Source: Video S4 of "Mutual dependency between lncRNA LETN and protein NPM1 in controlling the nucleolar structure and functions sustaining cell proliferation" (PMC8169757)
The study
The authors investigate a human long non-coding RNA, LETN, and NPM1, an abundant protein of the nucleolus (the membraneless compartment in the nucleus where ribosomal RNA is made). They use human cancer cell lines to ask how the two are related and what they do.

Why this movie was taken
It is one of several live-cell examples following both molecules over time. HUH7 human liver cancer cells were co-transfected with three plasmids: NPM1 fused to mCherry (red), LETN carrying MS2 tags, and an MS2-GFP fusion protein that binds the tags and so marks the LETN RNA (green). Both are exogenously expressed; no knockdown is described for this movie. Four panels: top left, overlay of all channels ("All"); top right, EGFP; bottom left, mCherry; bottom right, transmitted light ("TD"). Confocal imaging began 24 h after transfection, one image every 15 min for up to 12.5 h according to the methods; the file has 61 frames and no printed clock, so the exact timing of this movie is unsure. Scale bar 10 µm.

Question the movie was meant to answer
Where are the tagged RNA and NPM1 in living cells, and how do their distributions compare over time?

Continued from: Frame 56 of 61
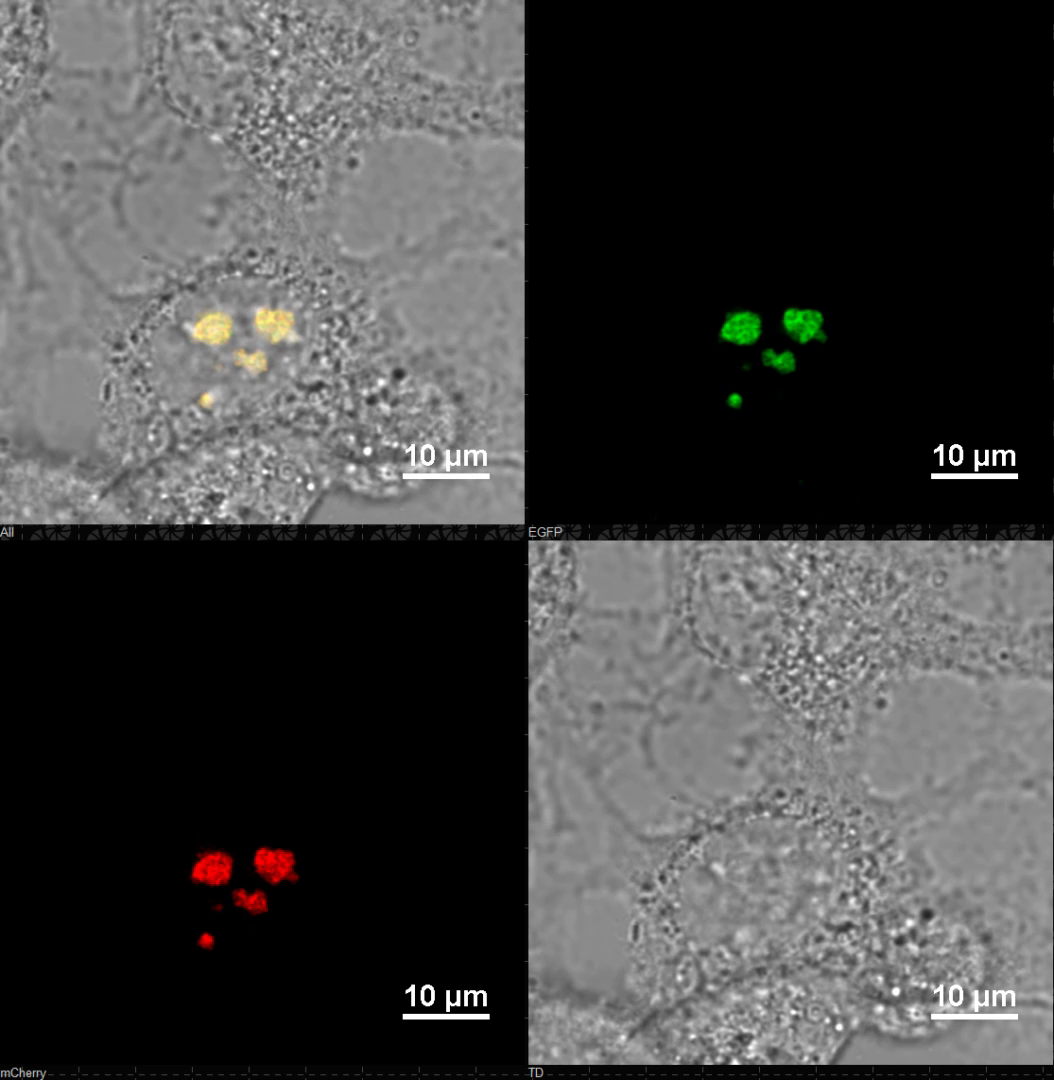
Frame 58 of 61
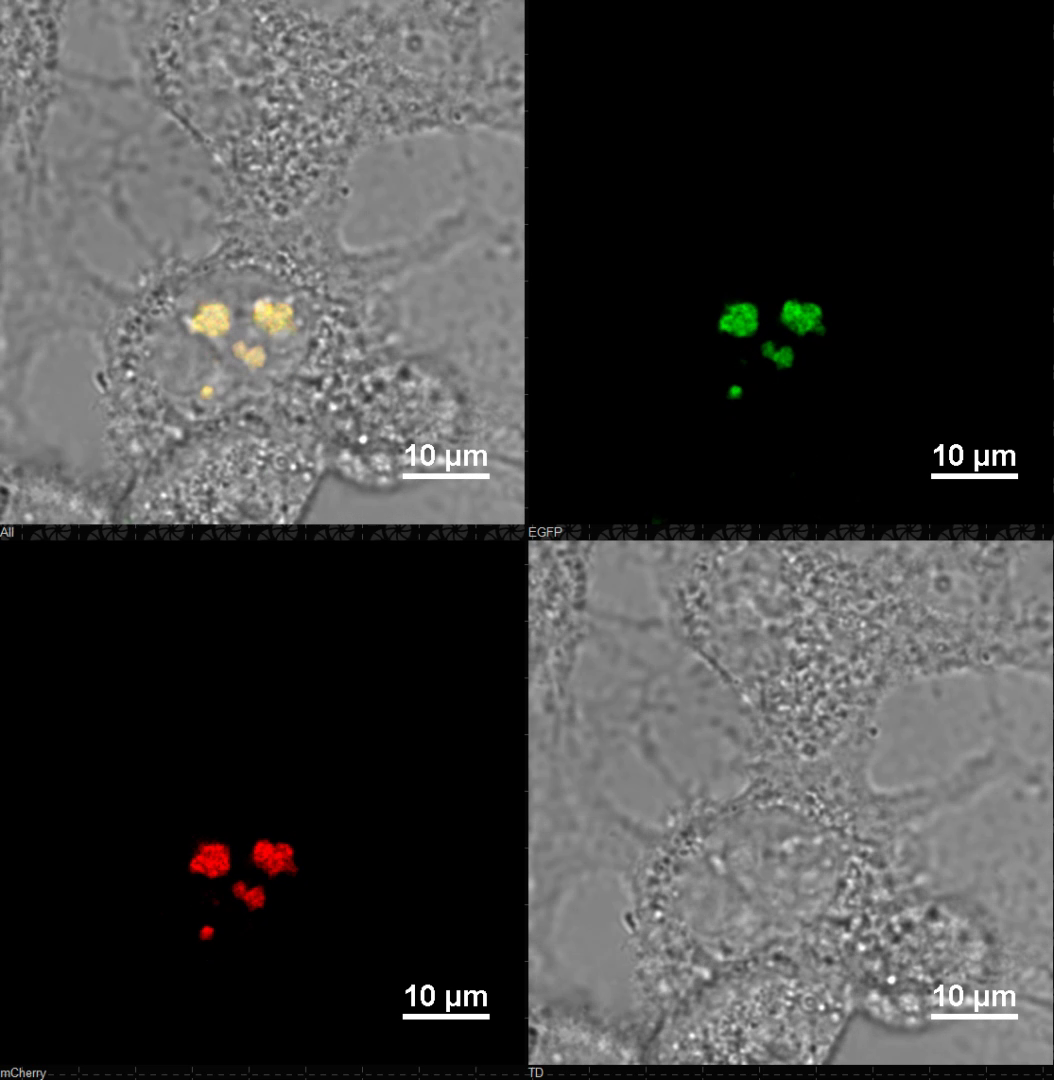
The cell across the gap keeps advancing on this one: its granular front moves another 2 to 3 µm into the strand over probably about 30 minutes and nearly reaches this cell, with no retreat. The nucleus continues toward it, carrying its nucleoli with little net turning. The two large bodies and the smallest travel about 0.9 to 1 µm, mostly in the first half, followed by a small sideways return. The crowded neighbours behind show the same step and pause, so these cells move together. Whether the cells pull on each other is unknown.

The middle body's centre moves only about 0.7 µm, partly because its shape changes: it now resolves into two touching lobes. They could be a real constriction or an early contact between bodies, but refocusing is simpler: the tiny body beside it nearly fades, the smallest shrinks slightly, and the nuclear outline sharpens in transmitted light. The notched nucleolus regains a clear cleft and keeps its small attached lobe, so its lobed form recurs without visible division. LETN and NPM1 share all these contours.

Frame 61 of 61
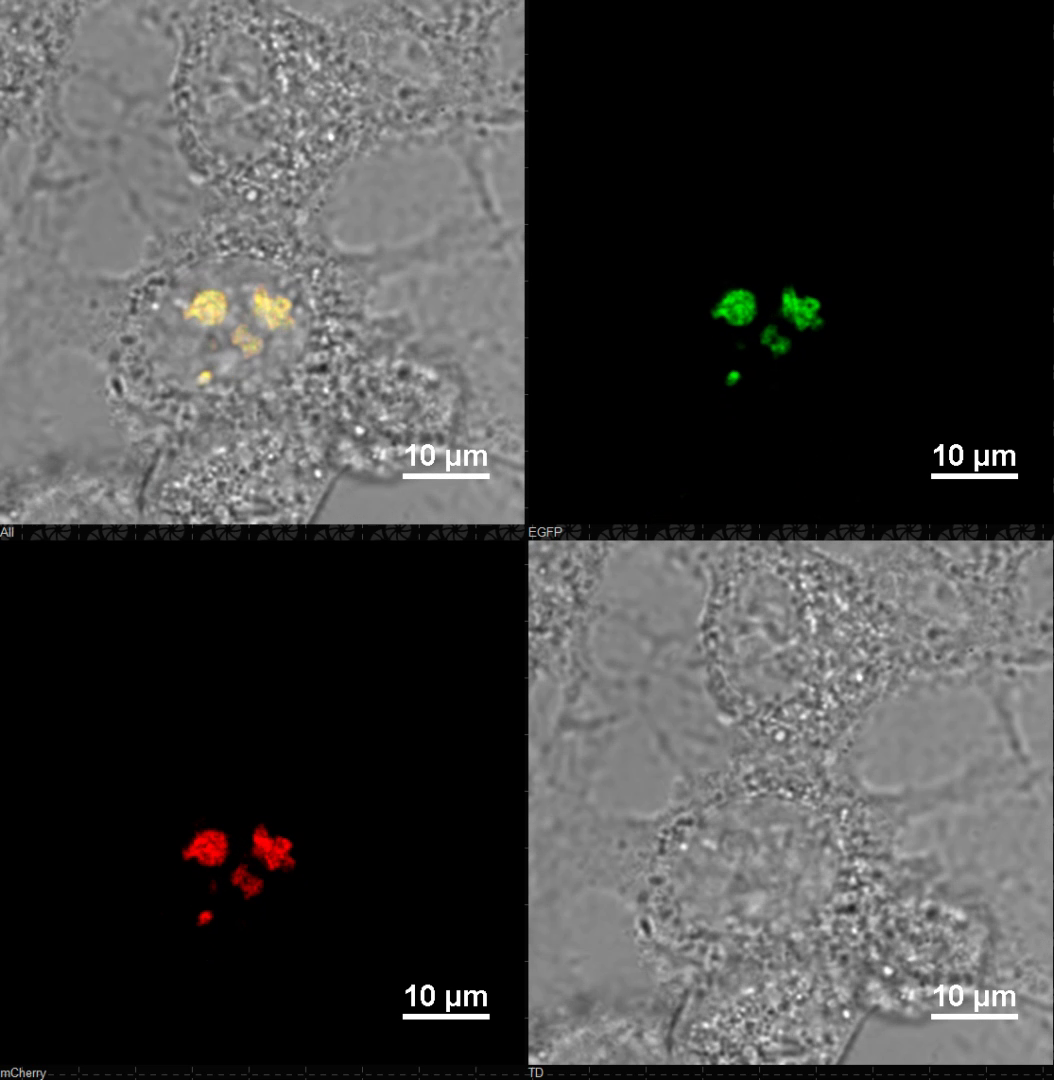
The nucleus moves further toward the cell across the gap and probably tilts or deforms, so its nucleoli travel unequally over probably about 45 minutes: roughly 0.9 µm for the notched one but 1.5 to 1.7 µm for the other three. The smallest and middle bodies therefore end about 5 to 7% closer to the notched one. That cell's main body now lies close by, and granules fill the strand between the two without a clear break, though their membranes remain unresolved. The crowded neighbours draw in behind, leaving bare space on their far side.

The large trailing nucleolus regains a projection pointing away from the others, while the notched one becomes more deeply cleft. Lobes recurring on the same bodies fit lasting irregular shape viewed at changing angles better than repeated fusion and fission. The middle body dims and becomes mottled in both markers, as it has before and recovered.

LETN and NPM1 have thus shared every detectable nucleolus throughout, with no clear separation. This supports stable co-residence of the overexpressed molecules, but neither direct binding nor dependence of one on the other is tested here.

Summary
Nucleoli are condensates formed around ribosomal DNA, with NPM1 building much of their outer granular layer. In this interphase HUH7 cell, NPM1 and MS2-GFP, reporting LETN, stay concentrated in the same nucleoli throughout. At 15 min per frame, 61 frames would span about 15 h, longer than the stated 12.5 h, so times are approximate.

During the first 2.5 h or so (frames 1 to 11), the nucleus moves and rocks one way and back, carrying four mostly round nucleoli with nearly fixed spacing, while the cells draw apart and clear gaps open. From about 4.5 h (frame 19), spacings change unequally, so the nucleus probably tilts or deforms, and by about 7 h (frame 28) the two large nucleoli have clearly bigger cross-sections. By about 10 h (frame 42) they are lobed, and another cell starts refilling the space on the trailing side. The nucleus then turns by about 10° and later turns most of the way back. From about 13 h (frame 53), the facing cell's cytoplasm advances while this cell and its crowded neighbours move toward it. Small bodies come and go, probably through focus. No fusion or fission is established. Cytoskeletal forces probably move the nucleus, while chromatin probably restrains the nucleoli.

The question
Tagged LETN and NPM1 are both concentrated in nucleoli, and their distributions match throughout in this cell: the two signals correlate at about 0.97 to 0.98 from start to end, and their overall ratio changes little. Frame 1 shows the shared bodies, frame 19 includes the small dim ones, and frames 42, 53 and 61 show shared lobes and gaps. The movie answers the location question clearly for the displayed signals, but only partly for the molecules. MS2-GFP marks the RNA indirectly, and the movie has no control for unbound MS2-GFP. Bleed-through alone is unlikely: in two sibling movies (Videos S3 and S5), neighbouring labelled cells have clearly different LETN-to-NPM1 ratios, and a few spots in Video S5 show NPM1 without LETN signal. Both molecules are overexpressed, display settings may hide dilute pools and saturate bright ones, and one optical section misses other planes. Direct binding, molecular exchange and mutual dependence are untested.

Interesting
First, the labelled nucleolar cross-section rises from about 26 to 47 µm² in total (frames 1 and 61), and the large bodies go from compact and round to lobed and gapped. The once-faint body was partly out of focus at first, which explains some of this, but the largest was already sharp and still enlarges by about 40%, mostly between frames 11 and 28. This could reflect growth, altered rRNA synthesis, continuing overexpression, flattening or light stress. I am sure of the measured increase, but less sure it is a volume change. Z-stacks, markers for fibrillar centres, rRNA labelling and low-expression or low-light controls would test it.

Second, the two large nucleoli end about 19% closer in projection (frames 1 and 61) without merging, and both end about 20% closer to the middle one. Nuclear rounding or deformation, or chromatin rearrangement, could bring them together, but tilt could do the same. My confidence in real approach is low to moderate. Three-dimensional tracking with chromatin and envelope markers would decide.

Third, the cells first retract from each other and later converge. Between frames 53 and 58 the facing cell's granular front advances steadily by roughly 8 to 9 µm along the strand, while this cell and its crowded neighbours move the opposite way. I am confident of the convergence, but not of contact or pulling. Membrane labels, traction measurement and actin or microtubule inhibition would test it.

